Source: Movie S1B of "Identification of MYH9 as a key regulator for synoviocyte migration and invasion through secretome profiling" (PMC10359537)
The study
The authors profile proteins secreted by fibroblast-like synoviocytes from patients with rheumatoid arthritis (RA-FLSs), then test one of them, MYH9 (the heavy chain of non-muscle myosin IIA), by siRNA knockdown and with the inhibitor blebbistatin, in culture and in mice.

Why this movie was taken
It is a control in a real-time wound migration assay. Cultured human RA-FLSs were transfected with control siRNA for 24 h, scratched with a pipette tip and given TGFβ (10 ng/mL). Companion movies use IL-1β instead, or MYH9 siRNA. Single panel, greyscale transmitted light (looks like phase contrast); no fluorescent marker. The printed clock runs from 0:00:00 to 16:40:00 (read as h:min:s) over 101 frames, so about 10 min apart. The printed scale bar appears to read 1000 µm.

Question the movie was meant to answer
How do control RA-FLSs under TGFβ behave around a scratch wound, and how does the cell-free area change, if at all, over about 16 h?

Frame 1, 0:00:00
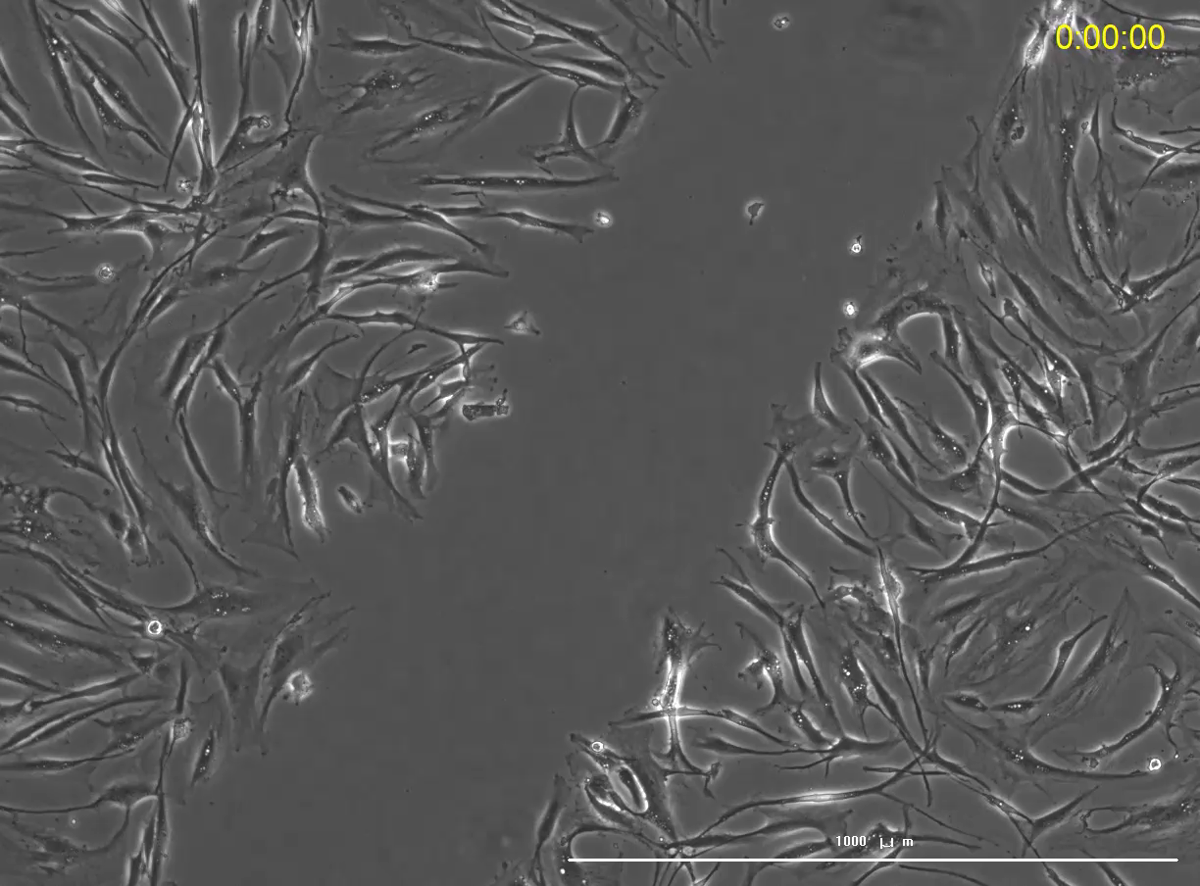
The fibroblast-like synoviocytes (RA-FLSs) stand on either side of a fresh scratch, with no cell yet bridging it. In the rheumatoid joint these mesenchymal cells line the synovium and invade cartilage. They crawl largely as individuals: actin polymerisation pushes out a leading edge, integrin adhesions grip the substrate, and myosin IIA, whose heavy chain is MYH9, pulls the body forward and helps free the tail. A scratch removes neighbours and contact restraint, opening space to move into. TGFβ can add Smad-driven transcription and contractility, probably over hours. Because control siRNA should leave MYH9 intact, this movie sets the baseline for the knockdown.

The cell-free strip is roughly half a millimetre wide, holding only a few small rounded or shrivelled cells, probably dislodged by the tip. The flanking cells are long, thin spindles that overlap and leave openings between them, so this is a loose fibroblast layer rather than a sealed sheet. Orientation at the margin is mixed: some cells point processes into the gap, others lie along it, and one on the right margin spreads a thin fan at its gap-facing end, possibly a lamellipodium. A single frame cannot show movement, and later closure could include division as well as migration.

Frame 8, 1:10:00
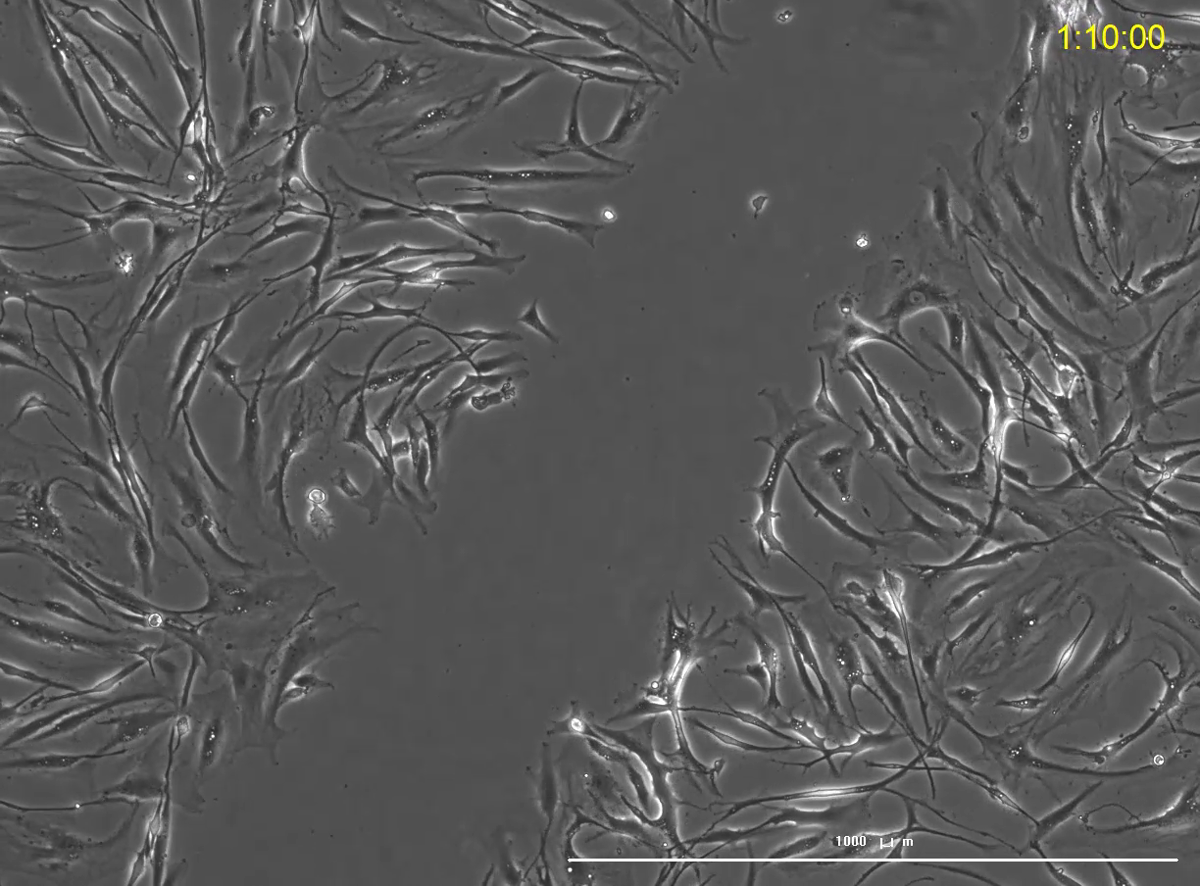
The RA-FLSs have begun with protrusion and re-spreading, and little of the gap has yet been filled. Several margin cells reach roughly 20 to 40 µm farther into the open strip, mostly as thin processes or fans, while their bodies lag. The right-margin fan noted earlier has lengthened along the gap, supporting its reading as a lamellipodium, and a cell lower on that side bristles with finger-like protrusions. This probably reflects actin assembly and new adhesions at edges freed from contact; myosin IIA would then pull the body forward, though the label-free image cannot show it.

At the left margin, a small shrunken cell just inside the gap flattens into a triangle, so it was attached and viable, unlike my earlier guess of dislodged remnants. Another cell there rounds up within about 20 minutes, leaving a fibrous trail, and stays compact; mitosis, detachment and death remain possible. So early a response need not involve TGFβ.

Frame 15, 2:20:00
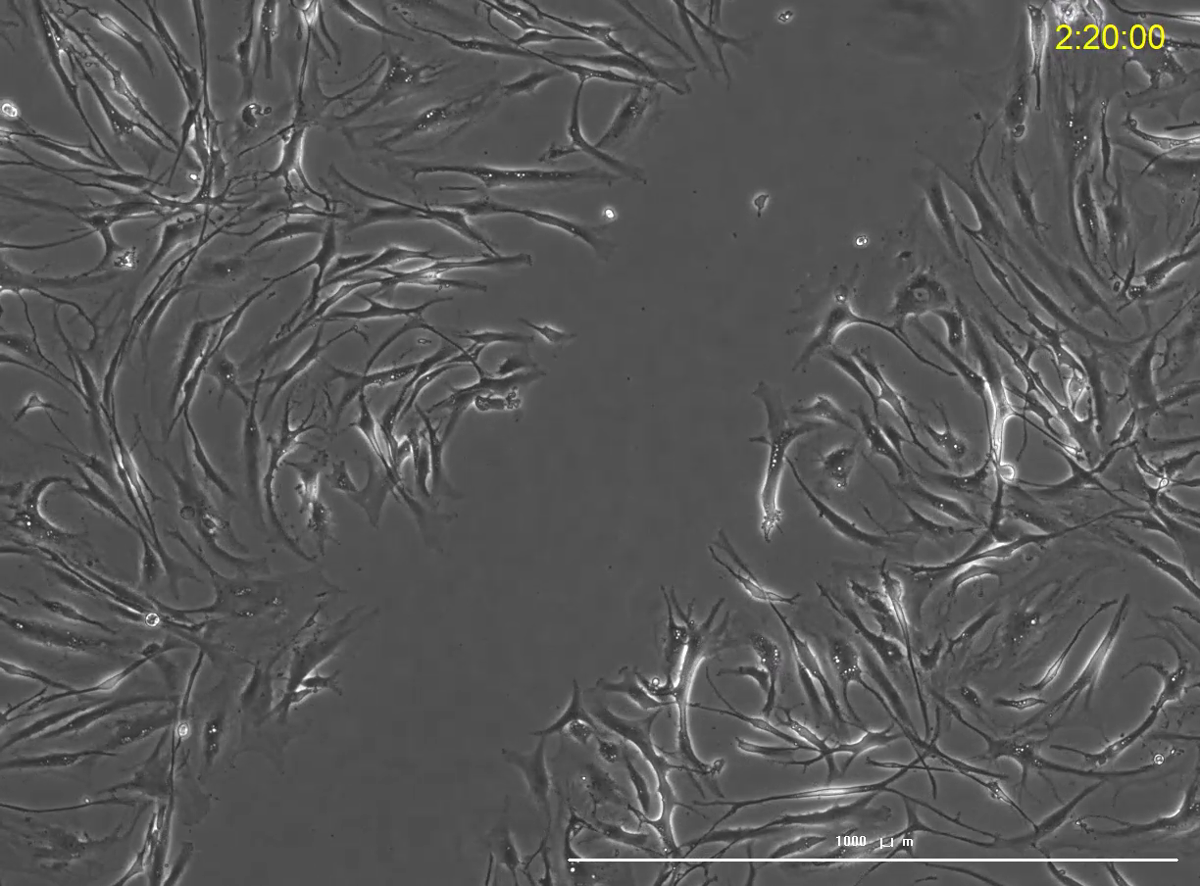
The RA-FLSs are cycling through protrusion, attachment and retraction, so the margins move unevenly and the gap remains open. The left-margin triangular cell becomes a spindle, its leading tip about 30 µm farther into the gap and its body shifting with it: the first clear sign of a body following its protrusion. On the lower right margin, a compact bright cell re-spreads and sends out processes, while its neighbour pushes a broad front roughly 60 µm outward.

The fan-bearing right-margin cell loses the long, thin process tethering its lower end to other cells between about 2:00 and 2:20, and that end pulls up into a ragged knob. A nearby cell also withdraws its gap-edge process before flattening again. Such recoil suggests adhesions yielding to actomyosin tension, probably involving myosin IIA, though passive elasticity could contribute.

The left-side cell that rounded earlier now extends processes again, which argues against death or detachment; distinct daughters cannot be resolved.

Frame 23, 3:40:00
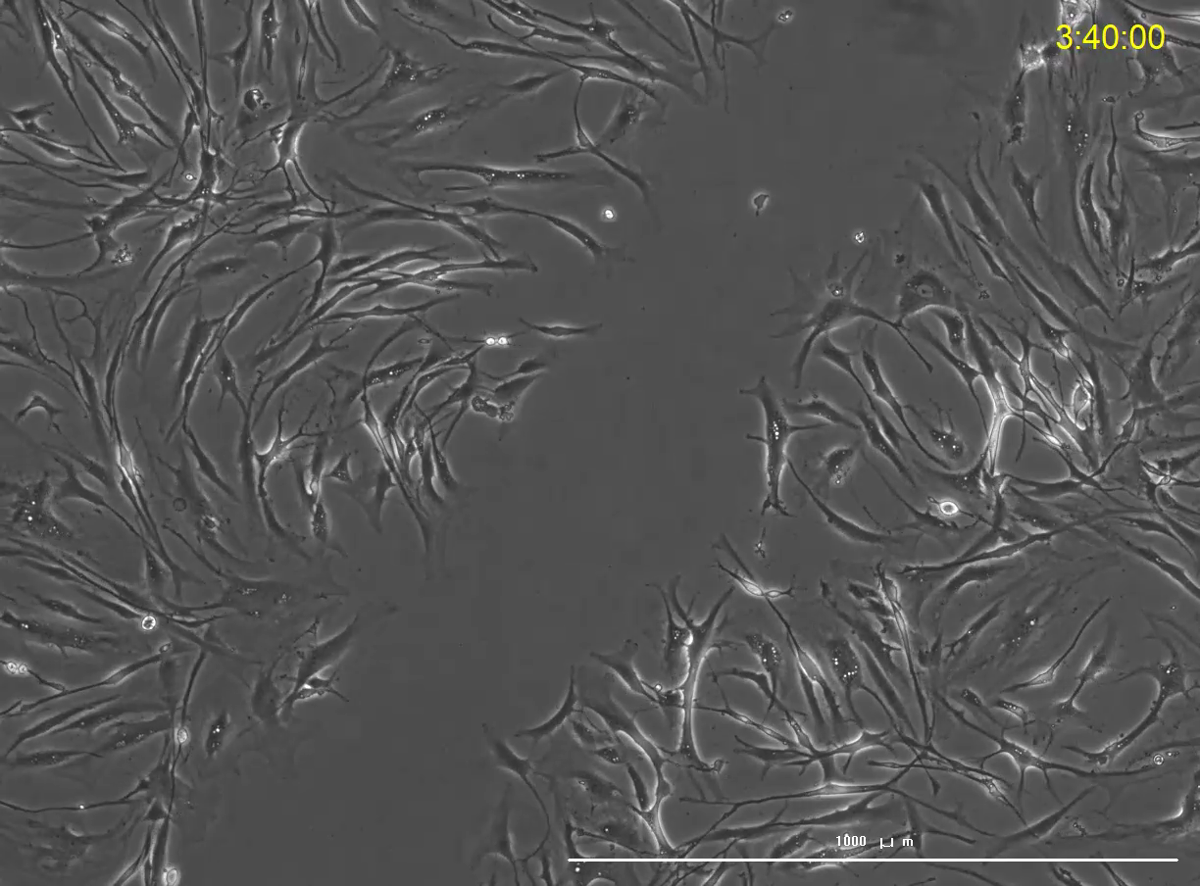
The RA-FLSs are dividing as well as crawling. Behind the lower right margin, a spindle cell rounds up by 2:30, becomes two-lobed at 3:00 and re-spreads by 3:30, the sequence expected of mitosis and cytokinesis. A smaller cell nearer the gap rounds and forms a doublet at 3:10, and another doublet appears at the left margin by 3:40. Cells dividing this early probably entered the cycle before the scratch, so neither the wound nor TGFβ need have triggered them. In other cells, non-muscle myosin II drives rounding and the cleavage furrow, so MYH9 knockdown could affect division as well as crawling.

Crawling continues: the left-margin spindle extends its tip roughly 40 µm farther, and a lower right cell narrows as it reaches outward. The fan-bearing cell's ragged knob separates on a thinning thread while the cell end splays into small feet, suggesting renewed adhesion and probably a shed fragment. The gap remains open.

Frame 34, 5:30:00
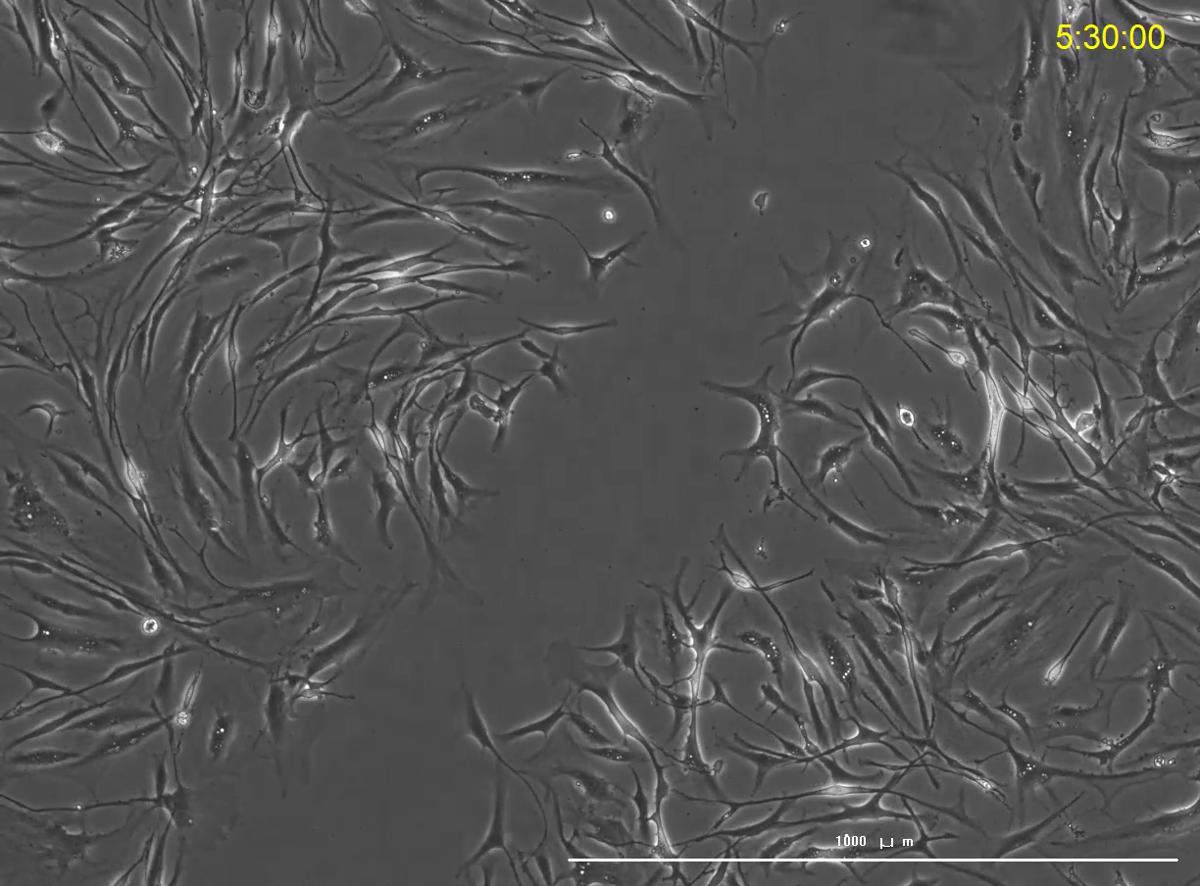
The RA-FLSs are now turning protrusion into net advance, cell by cell, so the gap narrows locally but stays open. The fan-bearing cell on the right margin, which lay along the gap, swings two arms into it; the upper reaches roughly 65 µm farther, and the edge between them bows inward. That arc suggests contractile tension between separate adhesions, probably actomyosin-driven. Its former knob stays where it was left, strengthening the shed-fragment reading.

On the upper left margin, a forked cell withdraws its curved rear process as its front advances, and a neighbour spreads a triangular front ahead of a thinning tail. Tail release is a step myosin IIA probably assists.

Division continues: a rounded cell behind the right margin forms a doublet by 4:00 and flattens by 4:40. The left-margin doublet also re-spreads, and its gap-side daughter becomes a short spindle heading into the gap, so a division here directly supplies an invading cell. Two more right-side cells become compact between 5:10 and 5:30, possibly entering mitosis. With no untreated comparison here, none of this can be assigned to TGFβ.

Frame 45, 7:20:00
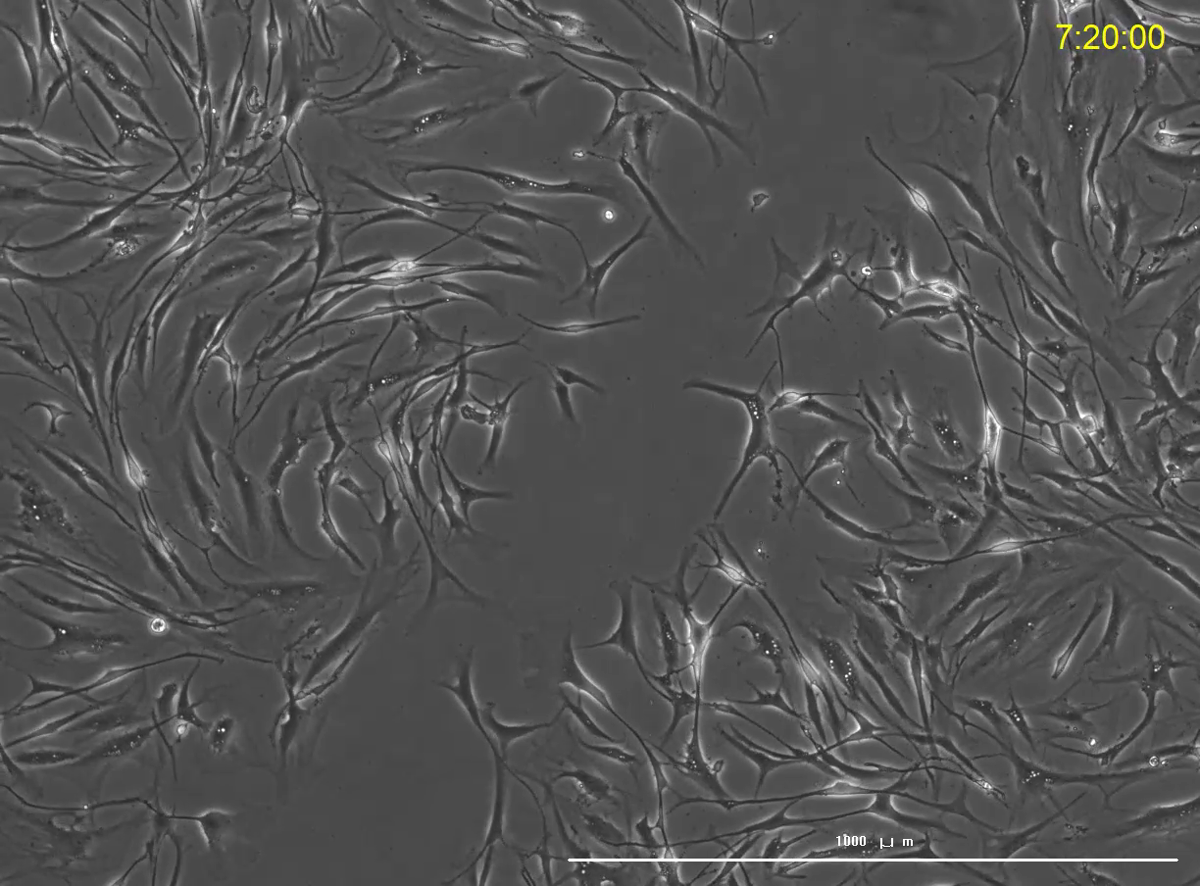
The RA-FLSs are narrowing the gap through individual excursions while a burst of division adds cells behind both edges. At the upper left, the formerly forked cell is now a straight spindle whose front passes its earlier faint lamella by about 45 µm. Lower on that margin, two small cells pull clear of their neighbours side by side; the one nearer the gap is the daughter of the doublet seen at 3:40. Breaking contact like this fits mesenchymal crawling rather than sheet migration. In the lower gap, facing processes come within roughly 100 µm without bridging.

The fan-bearing cell mainly lengthens its lower arm, along the gap, by up to about 100 µm, and its body shifts little. Protrusion therefore still outpaces translocation, which probably needs myosin-driven traction and release elsewhere.

Eight cells split into doublets between about 6:00 and 7:00, four on each side. On the right, one compact cell is a doublet by 6:00 and re-spreads by 6:40; a flat cell above it is round at 6:20, a pair by 6:50 and has processes by 7:20. The clustering may be chance, or shared timing left by earlier handling of the culture. Rapid re-adhesion restores migratory shape, but the new pairs have not yet filled the gap.

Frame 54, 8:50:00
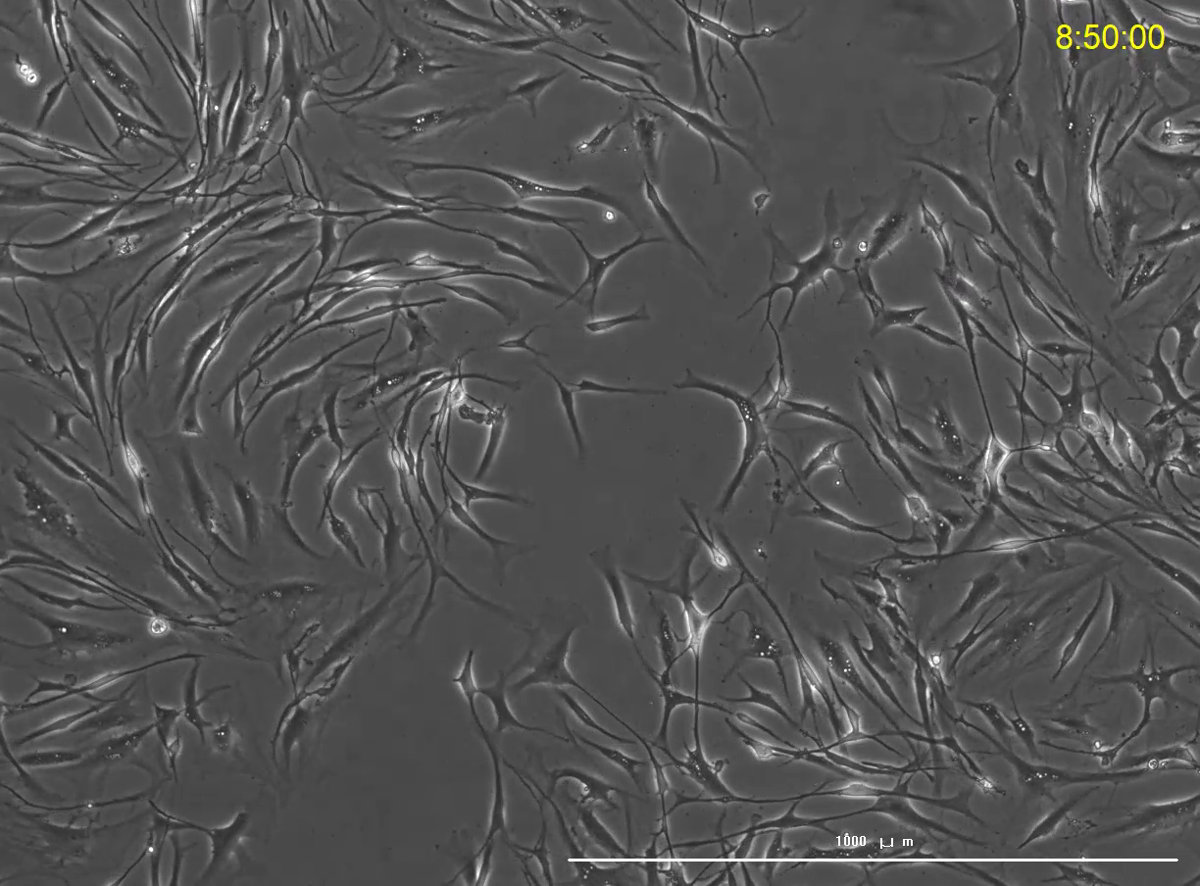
The RA-FLSs nearly bridge the gap for the first time, through individual processes rather than a joined front. Of the two small cells that moved in together from the left, the daughter of the early division sends out a thin process roughly 110 µm long by 8:40, and its tip now lies within about 20 µm of the fan-bearing cell's upper arm. Lower in the gap, a left-margin process reaches the very thin lamella of a triangular right-side cell, where the two touch or overlap by about 8:50. The bodies lag in both places, so the open space between them persists.

Near the pair, a left-side spindle shortens to about half its length: its rear draws in roughly 100 µm while its front holds. This is the release half of crawling, probably actomyosin contraction detaching the tail, and it shifts the body forward without new protrusion.

Division continues on the right margin. The cell beside the fan-bearing cell rounds by 7:40, forms a doublet at 8:00 and sends out branching processes by 8:40; another above it follows similar timing. Far behind the left margin, a cell rounded at 8:20 is paired by 8:50, so dividing cells are not confined to the wound edge.

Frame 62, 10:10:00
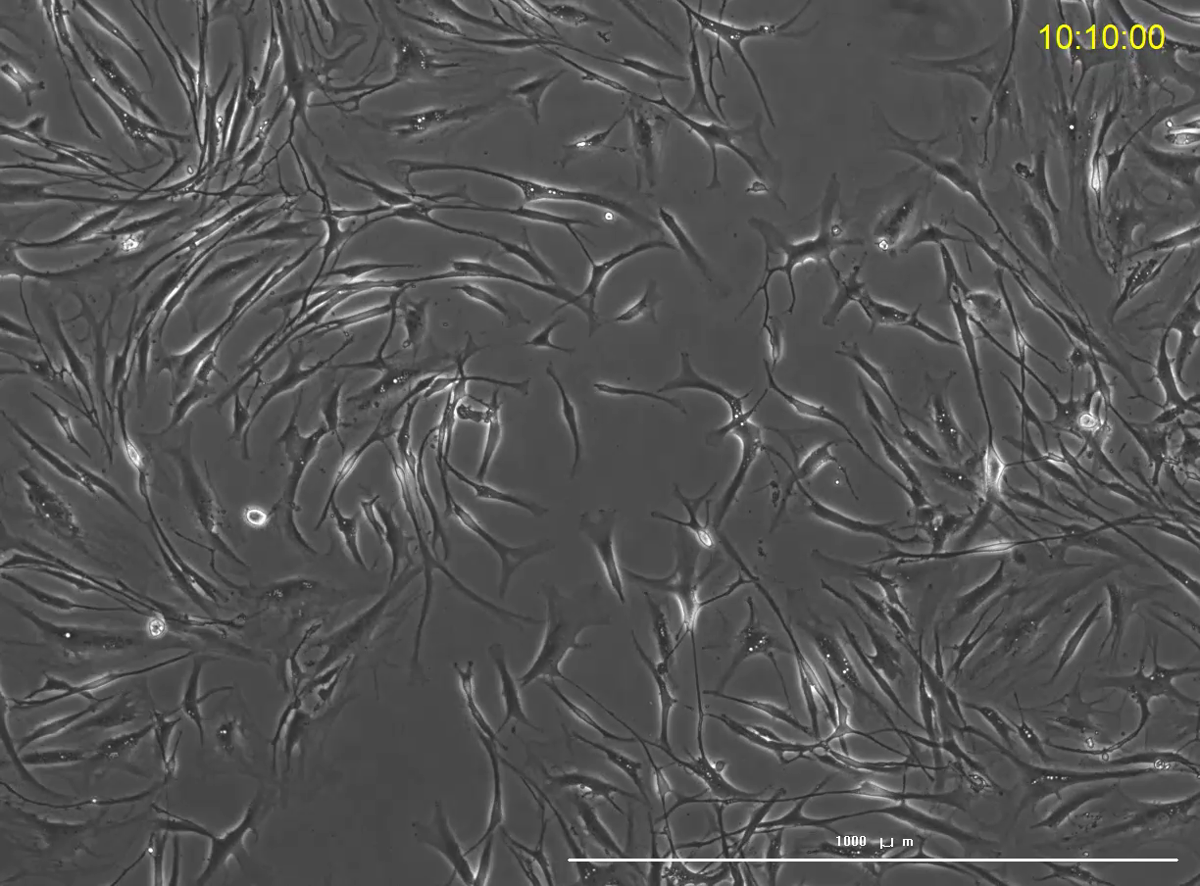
The RA-FLSs now carry whole bodies into the gap, not just processes. In its lower part, a spindle shifts roughly 60 µm along the gap behind a broad front, and the triangular cell beside it spreads a wide fan against the tip of a left-side process. Higher on the left margin, two cells push tips about 30 to 50 µm inward. This is probably adhesion-anchored traction coupled to tail release, where myosin IIA would matter most.

The two small cells that came in from the left part company by about 9:20. The daughter of the early division is now a thin spindle whose tip appears to touch or overlap the fan-bearing cell's upper arm from about 9:30. Its rear end is free, so this is a first contact between the two sides rather than a continuous span.

Division reaches the gap edge itself: a lower cell there is rounded from 9:00, two-lobed at 9:30 and re-spread by 10:00 as two bodies in tandem. Behind it, a lower right cell forms a doublet at about 9:10 and flattens by 9:40. Substantial gaps remain.

